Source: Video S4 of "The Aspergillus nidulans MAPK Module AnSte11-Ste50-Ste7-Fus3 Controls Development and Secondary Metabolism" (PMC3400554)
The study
The authors tag the A. nidulans counterparts of the yeast Fus3 mating-pathway proteins (kinases AnSte11, AnSte7 and AnFus3, and adaptor AnSte50), delete their genes, and examine where the proteins are in living hyphae and which ones associate.

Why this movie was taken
It is one of a set of time-lapses following pairs of module proteins in living cells. AnFus3 and AnSte50 each carry half of EYFP (N-EYFP::AnFus3, C-EYFP::AnSte50); the halves fluoresce when the two proteins come together (bimolecular fluorescence complementation). The caption calls this signal yellow; in the frames it appears green. Red is mRFP::Histone2A, marking nuclei. No membrane marker is mentioned. Single panel, single focal plane (spinning disc confocal), so spots can leave focus. One frame every 2 min; the printed clock runs from 00:13:59 to 00:58:00 (caption: 58 min total, 48 min shown). Scale bar 5 µm.

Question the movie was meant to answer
Where in the hypha is the AnSte50-AnFus3 signal, and does its position relative to the nuclei and the cell edge change over time?

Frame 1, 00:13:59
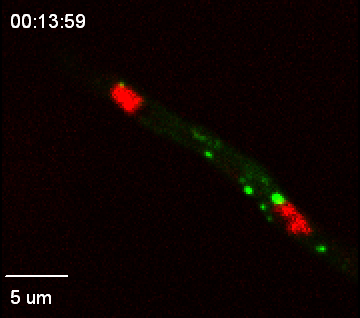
A hypha of *A. nidulans* is a tubular cell whose many nuclei share one cytoplasm, so a signal from the cell surface must cross that cytoplasm to change gene expression. In the yeast mating pathway, Ste11 activates Ste7, which activates Fus3. Ste50 is the adaptor that links Ste11 to the membrane (PMC6224500), and active Fus3 accumulates in the nucleus (PMC2219999). The split EYFP asks where AnSte50 and AnFus3 come together, whether directly or within a larger complex. Because rejoined EYFP halves rarely separate and can also self-assemble (PMC4100113), the signal shows where joined pairs are, not necessarily where they met or whether the kinase is active.

Here the pairs are mostly cytoplasmic, as a faint haze plus discrete foci, with most foci between two histone-marked nuclei about 16 µm apart. The largest focus abuts one end of one nucleus, and a fainter spot touches the rim of the other, so some complexes lie beside nuclei, perhaps at the envelope. Several smaller foci run along one side of the hypha, probably near the plasma membrane, though no marker confirms this. The interior of the body's nucleus is darker in EYFP than the cytoplasm flanking it, and the other shows none away from its rim spot, so the joined pairs are not concentrated in nuclei. The foci could be signalling assemblies, vesicle-bound complexes or protein aggregates; their movement should help tell these apart. No hyphal tip is identifiable, so the direction of growth is unknown.

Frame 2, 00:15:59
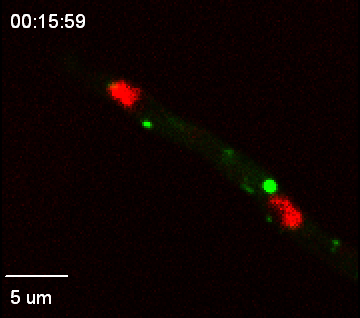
The AnSte50-AnFus3 pairs behave as two populations: one large body that stays with a nucleus, and small foci that mostly rearrange within 2 min. The large body shifts about 1.2 µm toward the other nucleus while its own nucleus follows by only about 0.6 µm, so a narrow gap replaces the slight overlap, though the body stays beside the same nuclear end. The other nucleus shifts about 0.4 µm the same way. The hyphal outline does not visibly move, so at least part of this is movement inside the cell. The body looks rounder and brighter, either because more complexes have joined it or because it is better focused.

Most bright foci along the hyphal side have faded or gone, while a new one lies near the other nucleus, about 5 µm from the closest earlier bright focus. In *Aspergillus*, organelles riding on early endosomes travel at about 1.7 µm/s (PMC9882315), so such transport is possible, but 2 min sampling cannot link the two foci, and focal loss could explain the disappearances. This turnover argues against all the small foci being fixed membrane patches. A few do stay: the spot on the other nucleus's rim is still there, dimmer, and a small focus beside the body's nucleus has not moved. Neither nucleus shows clear EYFP inside.

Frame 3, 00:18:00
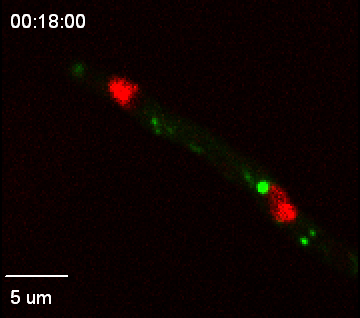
The large AnSte50-AnFus3 body stays with its nucleus, but the two do not move as one rigid unit. Both shift about 0.6-0.7 µm, the nucleus mostly along the hypha and the body partly across it, so they touch again. The other nucleus barely moves, so drift of the whole field cannot explain this. A loose tether to the envelope or simple crowding in a narrow tube would both fit. The body now looks slightly smaller, so its earlier gain probably came from focus rather than recruitment of more complexes.

The small foci have rearranged again. Two now lie just beyond the body's nucleus; they may be the pair seen about 2 µm farther out earlier, but this sampling cannot confirm it. A dim one appears beyond the other nucleus, where there was only haze. Such turnover suits mobile carriers or movement through the focal plane. Neither nucleus shows EYFP inside, so the pairs remain cytoplasmic.

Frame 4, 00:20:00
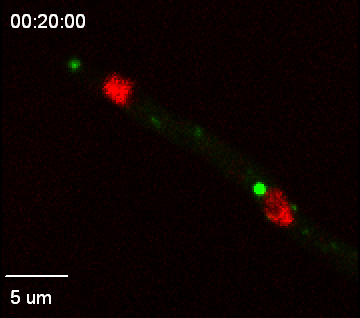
The large AnSte50-AnFus3 body keeps its place beside the nucleus. Both shift about 0.3-0.4 µm in a similar direction, mostly across the hypha, and remain in contact. Six minutes of association favours a loose tether, though crowding or slow diffusion of a large aggregate could also hold it there.

The small foci rearrange again. The two bright ones beyond this nucleus are gone, leaving a dim spot there and another at the nuclear rim. Between the nuclei, a faint focus appears on the side of the hypha opposite most earlier ones. Movement of carriers or loss of focus could explain each change. The focus beyond the other nucleus, by contrast, persists about 4 µm away and looks sharper, probably through better focus, so not every focus outside the large body is short-lived.

The body's nucleus now shows a histone-poor interior, possibly its nucleolus. No EYFP is evident there, where mRFP would mask it less, but this does not exclude weak signal in the surrounding chromatin.

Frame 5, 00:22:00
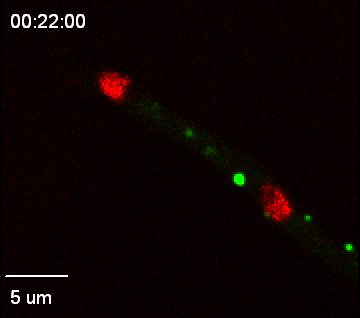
The large AnSte50-AnFus3 body has come away from its nucleus, which weakens the tether suggested earlier: any link must have released or stretched. The body travels about 1.8 µm along the hypha toward the other nucleus, while the nuclei shift only about 0.2-0.5 µm in roughly the same direction. Shared drift therefore explains little of it, and a gap of about 1.4 µm opens. The body now lies within about 0.4 µm of one side of the hypha, close enough to touch the cell edge. Its size and brightness hardly change, so it moves as a unit without visibly dispersing. A brief motor-driven run, cytoplasmic flow or diffusion of a large assembly could each cover this distance in 2 min.

The focus beyond the other nucleus has vanished after two frames, by transport or loss of focus. Two brighter foci now lie beyond the body's nucleus; the nearer may be the former rim spot, but this cannot be confirmed. A faint spot on that nucleus's opposite rim was already there at 20 min, so a small complex stays at the nucleus that the large body has left. Neither nucleus shows clear EYFP inside.

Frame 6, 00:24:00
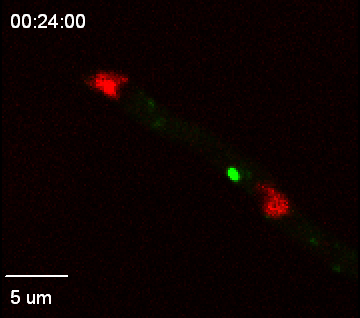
The large AnSte50-AnFus3 body has slowed rather than returning to its nucleus. After its 1.8 µm move, it goes only about 0.6 µm farther toward the other nucleus, leaving a gap of roughly 1.4-1.5 µm, and it stays close to the same side of the hypha. This argues against sustained directed transport, though a short motor-driven run, cytoplasmic flow or diffusion remain possible. The body is now oval along the hypha, perhaps because it is deforming, moved during exposure or consists of unresolved parts; it has not visibly split.

Both nuclei also change shape. The body's nucleus tapers toward the body, and the other, which shifts about 0.5 µm the same way, becomes angular with a point on its leading side. In *A. nidulans*, dynein is needed to move nuclei along the hypha (PMC6065395), so pulling may explain the tapering, but focus could contribute.

The brighter small foci are gone on both sides of the body's nucleus, replaced by dim ones, including a faint spot between it and the body. The spot on this nucleus's rim, however, is still there for a third frame, so not every small focus turns over in 2 min. Neither nucleus shows clear EYFP inside.

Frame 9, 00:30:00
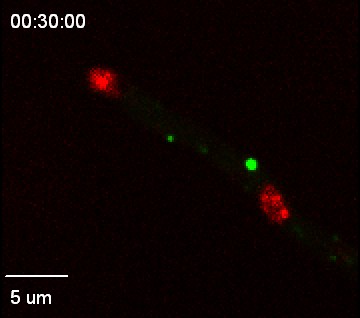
The large AnSte50-AnFus3 body moves back and forth around its nucleus, and its motion is not sustained in one direction. It first returns about 1.6 µm and nearly touches the nucleus, then crosses to the opposite side of the hypha and retreats, again leaving a gap of about 1.5 µm. From 28 to 30 min its centre lies no more than about 0.4 µm from the hyphal edge, opposite the side it approached at 22-24 min, so it may touch the cell edge on both sides in turn. The nucleus itself shifts only a few tenths of a micrometre. This return means the earlier separation was not a lasting release. A loose or intermittent link could explain it, but so could confined diffusion or cytoplasmic flow. Crossing the hypha argues against anchorage to one membrane patch. The body is round again, so its oval shape was temporary.

Both nuclei lose their pointed shapes without moving far, so any pulling was brief or the points came partly from focus. The small spot on the body's nucleus's rim lasts until 26 min and is gone by 28 min, after at least 6 min there. Other small foci keep changing, and a sharp one now lies near one side of the hypha between the nuclei. Neither nucleus shows clear EYFP inside.

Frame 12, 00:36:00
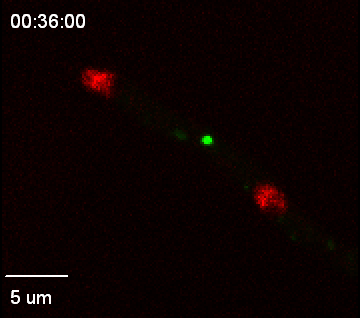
The large AnSte50-AnFus3 body now leaves its nucleus behind, moving about 4 µm along the hypha toward the other nucleus. It advances in all three 2 min intervals, by roughly 1.3, 0.8 and 1.9 µm, while both nuclei shift only about 0.5 µm. It keeps to one side of the hypha at first, about 0.3-0.5 µm from the edge until 34 min, and lies slightly farther in at 36 min; it may be sliding along the cell cortex or along a track near it. The gap widens to about 5 µm, so the earlier idea of confinement beside this nucleus no longer holds, and a persistent short link is unlikely. Its average speed, about 0.7 µm/min, is far below the roughly 1.7 µm/s of organelles carried on endosomes in this fungus (PMC9882315). Intermittent motor runs or local flow could produce this, and diffusion remains possible with only three steps.

By contrast, a small focus near the opposite side of the hypha, about 0.7 µm from the nucleus the body left, has stayed in place for all 6 min, brightening and then dimming. It may be docked, perhaps at the plasma membrane, and it did not follow the nucleus's late shift. Other small foci keep changing, and neither nucleus shows clear EYFP inside.

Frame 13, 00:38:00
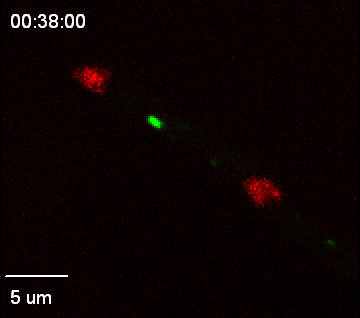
The large AnSte50-AnFus3 body makes its longest jump yet, about 4.4 µm along the hypha, and is now closer to the nucleus ahead than to the one it left. Its fourth consecutive advance favours directed movement over diffusion. Both nuclei shift the same way, by only about 0.5 and 0.9 µm, so local flow or motor-driven runs are more likely than drift of the whole cell contents.

The body is again elongated along the hypha, perhaps because it is being pulled, moved during exposure, or has an unresolved partner. It passed the position of a dim focus that is now gone, so joining is possible, but no merger is seen.

The focus that seemed docked near the trailing nucleus is no longer there. A dim one lies about 3 µm away, but transport and focal loss cannot be separated. Another focus, beyond that nucleus, stays put while the nucleus moves, so it may be anchored. Neither nucleus shows clear EYFP inside.

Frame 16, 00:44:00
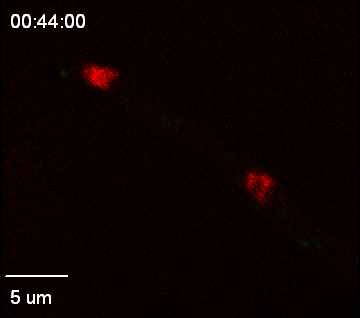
The large AnSte50-AnFus3 body switches from travel to rest at a second nucleus, then disappears from view. By 40 min it has covered about 6 µm, its fifth straight advance, and lies against the nuclear flank. That nucleus shifts about 0.5 µm, backing up roughly 0.3 µm along the hypha, so flow carrying all the contents together is unlikely; motor-driven runs fit better, although local flow remains possible. The body is round again and about half its stretched length. Its visible area also halves within 2 min, more than bleaching should cause, so it is leaving the focal plane or losing complexes, although no fragment is seen behind it. It then barely moves relative to the nucleus until 42 min, suggesting temporary capture by the envelope or crowding against it.

By 44 min only a small, dim focus lies about 1.6 µm beyond this nucleus. The body may have left the focal plane, moved away or dispersed; the haze does not visibly brighten. Neither nucleus gains clear EYFP, so nuclear entry is not shown.

The focus beyond the other nucleus that I called possibly anchored probably was not: it either moved about 1.7 µm by 40 min or was replaced.

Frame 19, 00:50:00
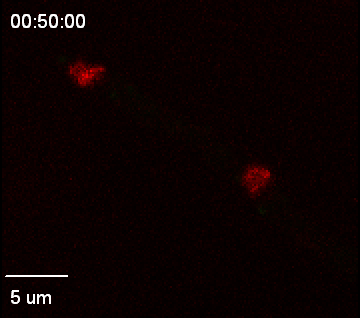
The large AnSte50-AnFus3 body does not reappear over the next 6 min, so its loss was not a one-frame lapse. It may have stayed out of focus, moved along the hypha beyond the field or dispersed. The cytoplasmic haze stays faint, which gives dispersal no support, but photobleaching could hide a small gain.

The remaining pairs are in small, short-lived foci. Two lie just beyond the nucleus the body first left; 2 min later a single brighter one lies about 5.5 µm from that nucleus's centre, and by 50 min only dim spots remain near either nucleus. This suits mobile carriers or focal passage, not stable docking.

The nucleus the body last touched moves about 1 µm away from the other by 48 min, then slows and becomes notched, with a point on its trailing side. The other follows by only about 0.3 µm in that time and 0.5 µm by 50 min, so shared drift explains only part; motor pulling could add the rest. Neither nucleus gains clear EYFP, so the body's disappearance has no visible nuclear counterpart.

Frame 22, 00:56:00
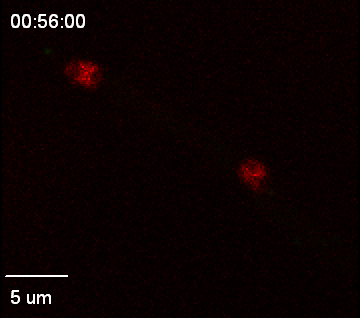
The AnSte50-AnFus3 pairs now show one longer-lived small focus, so not every late focus is short-lived. It lies beyond the nucleus the large body last touched, stays about 3.3 µm from that nucleus's centre from 52 to 56 min, and shifts only about 0.5-0.6 µm per step. The nucleus barely moves, so confined diffusion or loose docking could hold the focus there. It might be a remnant of the large body, but the gap since 42 min rules out tracing it. The focus beside the other nucleus is gone by 52 min.

The last-touched nucleus loses its notch by 52 min, so that deformation was temporary. The other rounds up, then tapers on its trailing side as it moves about 0.6 µm toward its neighbour by 56 min, perhaps pulled by motors. A small EYFP spot overlaps this second nucleus at 54 min only, within about 0.5 µm of its centre. It is as bright as the longer-lived focus, so it is probably a real complex rather than noise, but one focal plane cannot separate a spot inside the nucleus from one just above or below it. It is gone 2 min later, and nuclear entry remains unshown.

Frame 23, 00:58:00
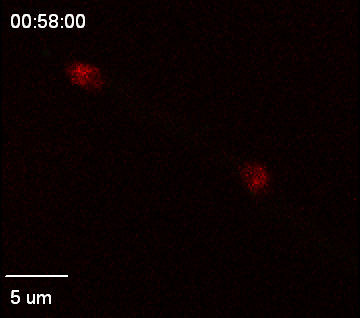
The AnSte50-AnFus3 pairs end the movie in the cytoplasm. The small focus beyond the last-touched nucleus persists for a fourth frame, moving only about 0.2 µm and staying roughly 3.5 µm from the nuclear centre. This fits confined diffusion or loose docking, but it is much dimmer, through focal drift, bleaching or loss of complexes. Faint signal at the other nucleus's trailing end is replaced by a barely visible speck on its rim, too weak to call recruitment.

That nucleus loses its taper and moves back about 0.4 µm, undoing about two-thirds of its last advance, so any pull was brief.

Over the whole movie, the large body left one nucleus, passed close to both sides of the hypha, rested against the next nucleus and then vanished from view, so its nuclear contact was temporary. No frame shows convincing EYFP accumulation inside a nucleus, and the body's first nucleus stays darker in EYFP than the cytoplasm flanking it in nearly every frame. However, BiFC would miss AnFus3 entering without AnSte50, and without a membrane marker, contact with the cell edge remains unproven.

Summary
In the yeast mating pathway, an adaptor and three kinases relay a surface signal to the nucleus. Here split EYFP reports where joined AnSte50-AnFus3 pairs sit in a hypha, not whether AnFus3 is active. From 14 min the pairs form a faint cytoplasmic haze, many small foci and one large body against a nucleus. The body stays there until 20 min, separates by 22 min and moves back and forth, and from side to side of the hypha, until 30 min. It then crosses about 14 µm to the neighbouring nucleus by 40 min, rests beside it until 42 min and is gone from view at 44 min.

Most small foci change between frames, but a few stay: one on the first nucleus's rim from 20 to 26 min, one near the hyphal side from 30 to 36 min and one beyond the second nucleus from 52 to 58 min. Both nuclei shift about 4 µm the same way overall, with passing shape changes and no visible division. By 58 min the EYFP haze has fallen roughly tenfold and mRFP by about 60%, so bleaching probably contributes and the fading need not mean that complexes came apart.

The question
The movie answers this partly. The AnSte50-AnFus3 signal is mainly cytoplasmic, and its position relative to the nuclei clearly changes: the large body lies at one nucleus at 14-20 min, stands apart at 22-24 and 28-30 min, travels between the nuclei at 32-38 min and contacts the second at 40-42 min. Its position relative to the cell edge changes too: its centre is about 0.4 µm from one side at 22-24 min and no more than about 0.5 µm from the opposite side at 28-34 min. Small foci also lie along the hyphal side at 14 min and near it at 30-36 min, but without a membrane marker, attachment there is unproven. No frame shows convincing accumulation inside a nucleus, and the first nucleus is darker in EYFP than the cytoplasm flanking it; the spot at 54 min is probably real but could lie above or below the nucleus. No tip is identifiable, so tip-to-nucleus movement cannot be judged. AnFus3 entering without AnSte50 would be invisible.

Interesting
1. The large body switches from local wandering to a run between nuclei, with steps growing from about 1 to 6 µm per 2 min. Intermittent motor transport is plausible, and local flow is possible; confidence is moderate. Second-scale imaging with benomyl or motor mutants, plus an inert tracer particle, would separate them.

2. The body stays one object as it travels, while most small foci turn over. Its visible area falls to well under half by 40-42 min, so loss of complexes, bleaching or defocus cannot be separated. It could be a large signalling assembly, an organelle-bound cluster or an aggregate stabilised by BiFC. The paper's AnSte50-GFP and AnSte7-GFP movies, which use whole GFP, also show bright spots moving to and from nuclei, so mobile foci do not require BiFC; confidence in this body's identity is low. Endosome and vacuole markers, FRAP and an interaction-dead control would help.

3. Both nuclei shift about 4 µm yet stay roughly 16 µm apart (16.5 µm at 14 min, 15.9 µm at 58 min), and sometimes become pointed. The bends of the hyphal outline move by at most about 1 µm, so stage or hyphal drift explains little and the nuclei move inside a nearly stationary cell. Shared cytoplasmic movement, motor pulling or both could do this; confidence in the movement is moderate, in its cause low. A microtubule marker, tracer particle and dynein mutants would test this.

